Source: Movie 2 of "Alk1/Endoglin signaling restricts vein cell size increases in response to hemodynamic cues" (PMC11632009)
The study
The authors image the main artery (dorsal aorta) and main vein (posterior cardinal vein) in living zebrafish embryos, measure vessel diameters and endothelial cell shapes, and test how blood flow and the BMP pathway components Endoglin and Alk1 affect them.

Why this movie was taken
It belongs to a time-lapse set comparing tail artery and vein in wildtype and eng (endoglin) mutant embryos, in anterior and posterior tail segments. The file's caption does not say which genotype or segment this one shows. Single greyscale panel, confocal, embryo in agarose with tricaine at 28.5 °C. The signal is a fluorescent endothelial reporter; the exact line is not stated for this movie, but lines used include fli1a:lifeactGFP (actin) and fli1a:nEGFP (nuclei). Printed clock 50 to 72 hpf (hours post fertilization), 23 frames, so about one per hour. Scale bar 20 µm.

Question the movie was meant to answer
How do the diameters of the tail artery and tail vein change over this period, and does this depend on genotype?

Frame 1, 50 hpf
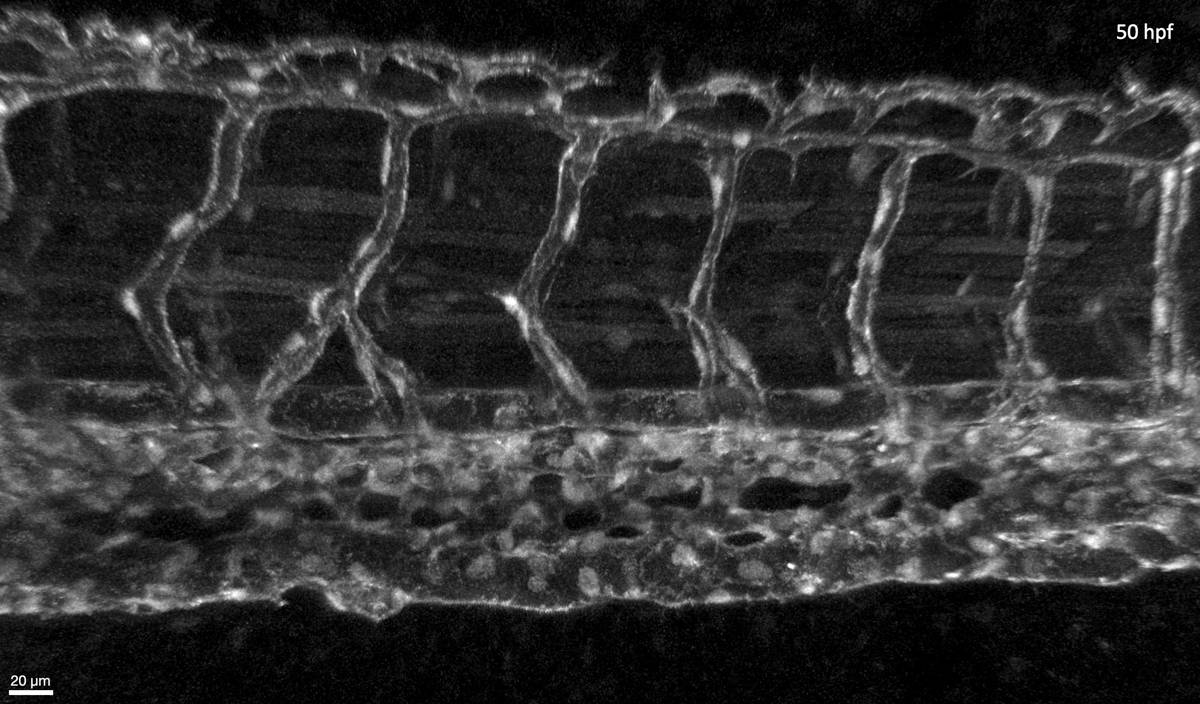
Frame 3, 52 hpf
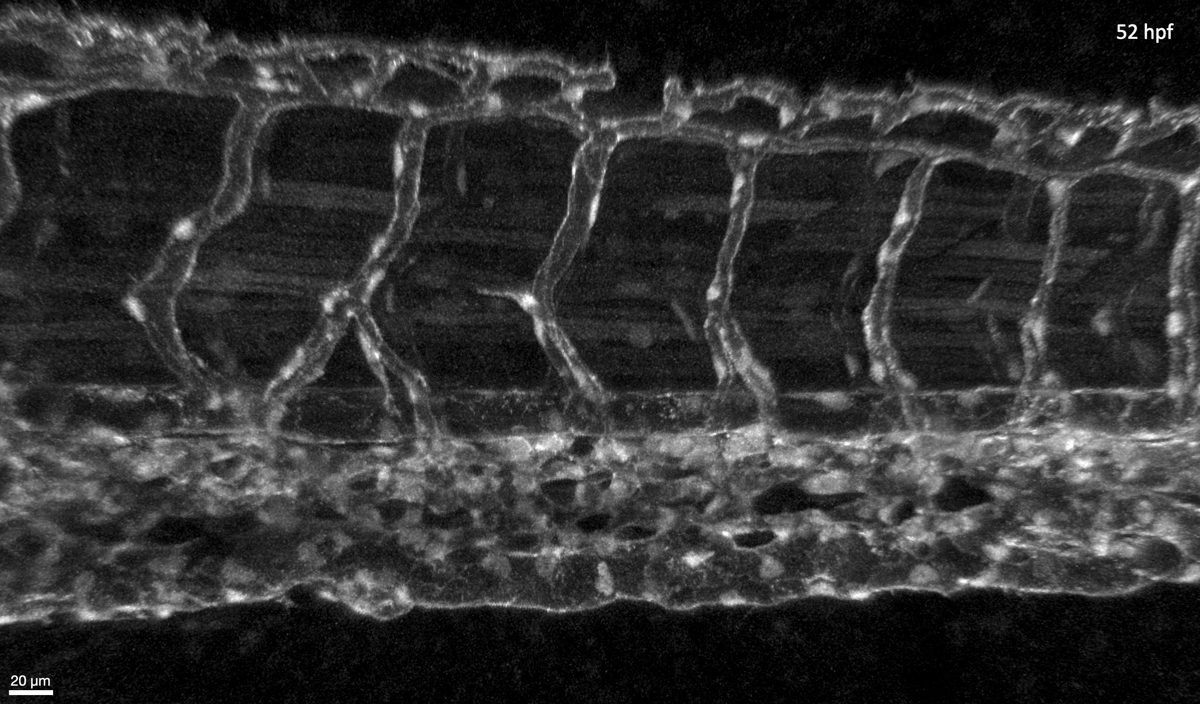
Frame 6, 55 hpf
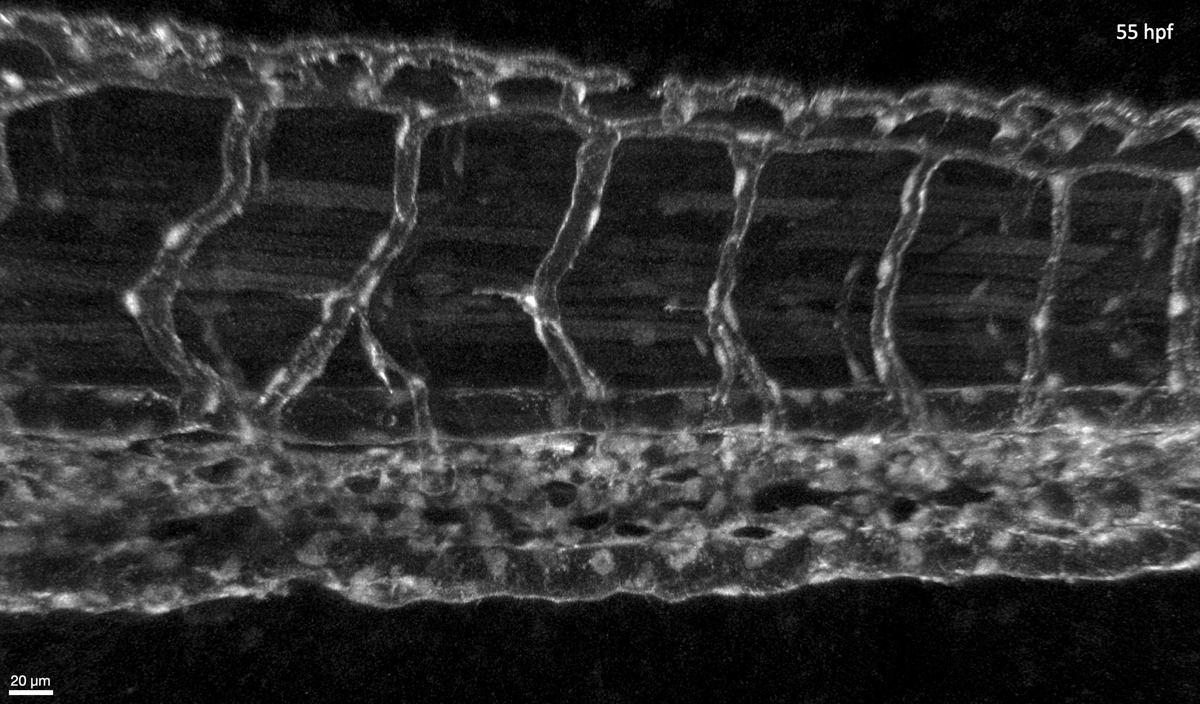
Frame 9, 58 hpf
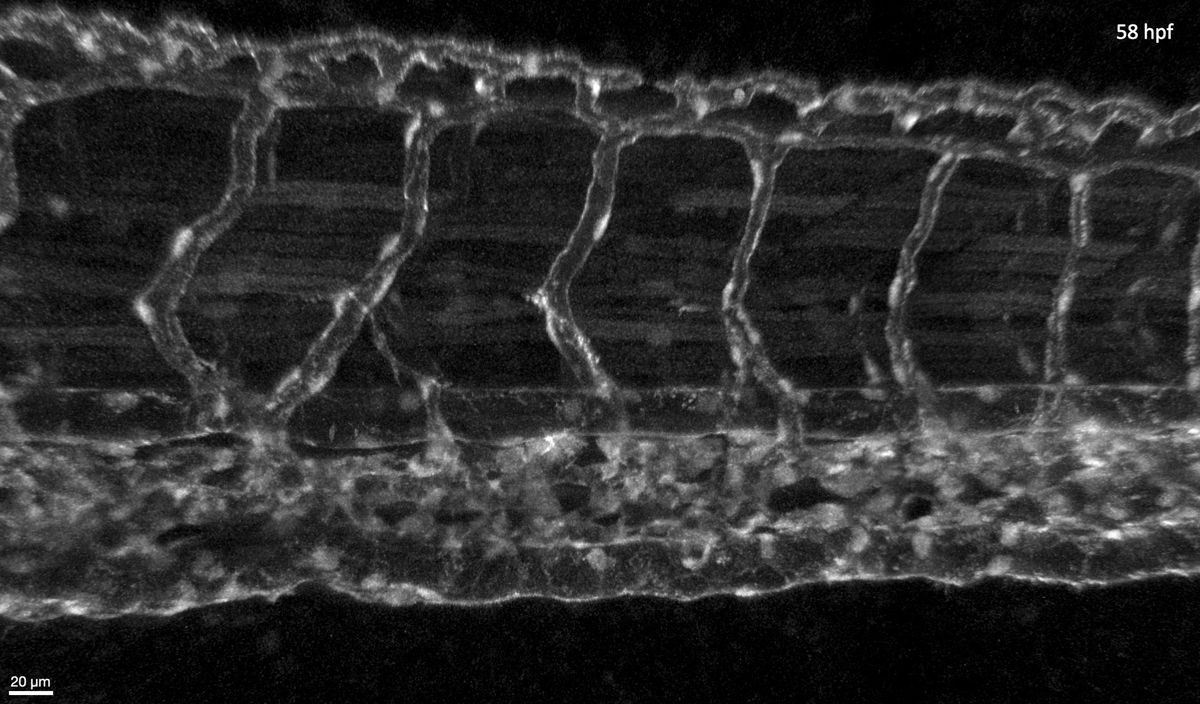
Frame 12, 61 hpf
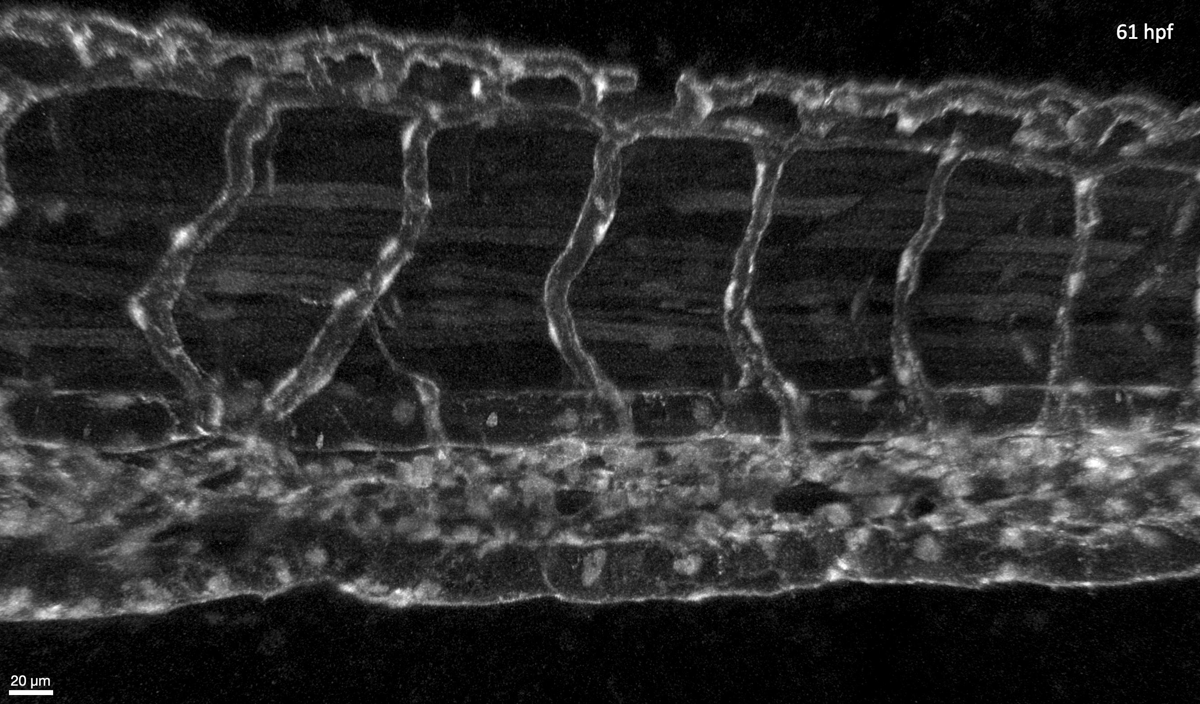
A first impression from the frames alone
The forked vessel keeps the limb on the unusual path and prunes the limb on the normal chevron path. Seen: most other intersegmental vessels bend at mid-height and then run tailward to their base. The forked vessel's open limb instead slants headward and meets the artery/plexus almost at the base of the first vessel. The limb that collapses at 52-58 hpf is the one following the usual ventral course. Inference: the segment loses its orthotopic root and keeps one that nearly shares an inlet or outlet with the neighbour, so flow rather than segment-boundary guidance may decide which limb survives. The notes treat this as an ordinary arterial-versus-venous choice and do not mention the geometry. Left-right overlap or a misrouted secondary sprout could produce the same picture.

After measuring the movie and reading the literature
A vein branch reaches the neighbouring segment's vessel
In one zebrafish tail, one of 27 small vessels between body segments loses its artery connection and lets its own vein branch shrink to a thread, while keeping a slanted branch to a vein opening next to its headward neighbour.

What could not be tested comes first: there is no z-stack, no frame before 50 hpf, no flow and no arterial or venous marker. Anatomy and its change over time are seen; origin and cause are inferred.

The forked vessel is real and rare. It is 1 of 27 vessels, over four movies, whose lower limb leans headward by more than 20 degrees; it leans 37 degrees, and the next most negative vessel leans 12. The headward limb keeps its calibre while the tailward limb narrows from 33-40 px to 18 px by frame 7.

Zooming in changes the picture. The tailward limb is two roots side by side. One is a strand to the aorta, whose tip comes free at 54-55 hpf. The other is a tube that crosses the aorta to the venous plexus. The kept headward limb crosses the aorta too. A path-continuity test with null paths agrees that the aortic strand is lost at frames 6-7, and finds the same event in a control vessel, V4, at frames 12-14. The same test says the vessel's own venous root is never cut: it shrinks to a thread but stays above background to 72 hpf. So 'prunes' is right for the artery link and too strong for the vein link.

Where did the odd root come from? It sits where segment 1's own venous sprout would be expected, given root spacings of 145-172 px. The headward neighbour seems to send a limb to the same point until frame 8. The path test, however, finds signal there until about frames 14-16, and a faint far-side vessel runs close by. One sprout shared by two neighbours is therefore the likeliest reading, but not shown.

The general process is known. Most secondary sprouts make aorta-vessel-vein connections, then one branch is lost. Aberrant targeting involving two sprouts or two vessels was counted in 2.4% of control cases in the trunk, similar to this single case. V4 resolves to a vein on the normal path, and a file 4 vessel keeps its artery.

The first reader's geometry is confirmed. Its inference, that flow overrides boundary guidance, is untested, and the choice was among three roots, not two. All five main figures of the source paper were viewed and none treats these roots. What is left as new is one vessel in which the off-path venous root stayed open and the on-path one collapsed. Stacks from 30 hpf with flow would decide it.

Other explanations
1. Contralateral vessel overlapping in projection, 0.07 for the kept limb. Against: as bright and sharp as V2's upper part, joined without a step, and the two straighten into one tube; far-side vessels here are faint and blurred. For the V1-node link, 0.35: a faint vessel enters that area and the late path signal may come from it.
2. Headward limb is the original aortic root, 0.08. Against: it passes the ventral aortic wall, and a separate aortic strand detaches on the normal path. The node is crowded, so an additional aortic opening cannot be excluded.
3. eng-specific misrouting, 0.1. With 1 of 27 vessels, genotype cannot be tested. This file is probably the mutant anterior tail: its aorta between vessels 2 and 3 is 57 px at frame 1 and 58 px at frame 23, while file 1 narrows from 50-52 to 34-36 px, as in Fig. 5. Other positions in this movie were noisier and do not all agree.
4. Flow rather than segment-boundary guidance picks the survivor (first reader): cannot tell. Plausible from known work, but no flow readout. The framing as a choice between two limbs is wrong; there are three roots.

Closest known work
Nearest: PMC7904002 (opened; trunk). In controls very few ISVs are reached by two secondary sprouts; 2.4% in controls versus 13.8% after vash1 knockdown, worded as sprouts 'reaching two different ISVs' in the text and as one or two sprouts reaching an ISV in the legend. Three-way connections take 8.9 h to resolve in controls. Same: the double-contact anatomy, at a frequency (1 in 41) similar to my 1 in 27. Differs: the passages read do not say which of two venous roots stays open.
PMC6737902 (opened): most secondary sprouts form aorta-ISV-vein three-way connections and one branch is then lost; at least 77.5% of future arterial ISVs have them transiently; Notch and flow shape the outcome. Same: V4 and the mechanism class. Differs: one venous root per vessel in the passages read.
PMC6294260 (opened): a venous ISV biases its neighbours to stay arterial; consistent with V1 beside V2.
PMC8205915 (opened, no relevant hit). PMC5234075 and PMC6499541: titles and openings only.
Left as new: one example of an off-path venous root staying open while the on-path one collapses.

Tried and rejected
Second headward root: none beyond -20 deg in 27 vessels; strongly negative fragments elsewhere (e.g. x~1101 in main frame 1) were plexus material or small pieces. Fixed moving boxes for root intensity failed because the tail shears; replaced by locally registered path test with null paths and V4 as positive control. That test confirmed loss of the two aortic roots, did not confirm disconnection of V2's own venous root, and did not confirm V1's release at frame 9. Genotype from aorta width: suggestive only. Flow cannot be read at one frame per hour. Ten literature searches returned no paper on an off-path venous root persisting as the outlet.

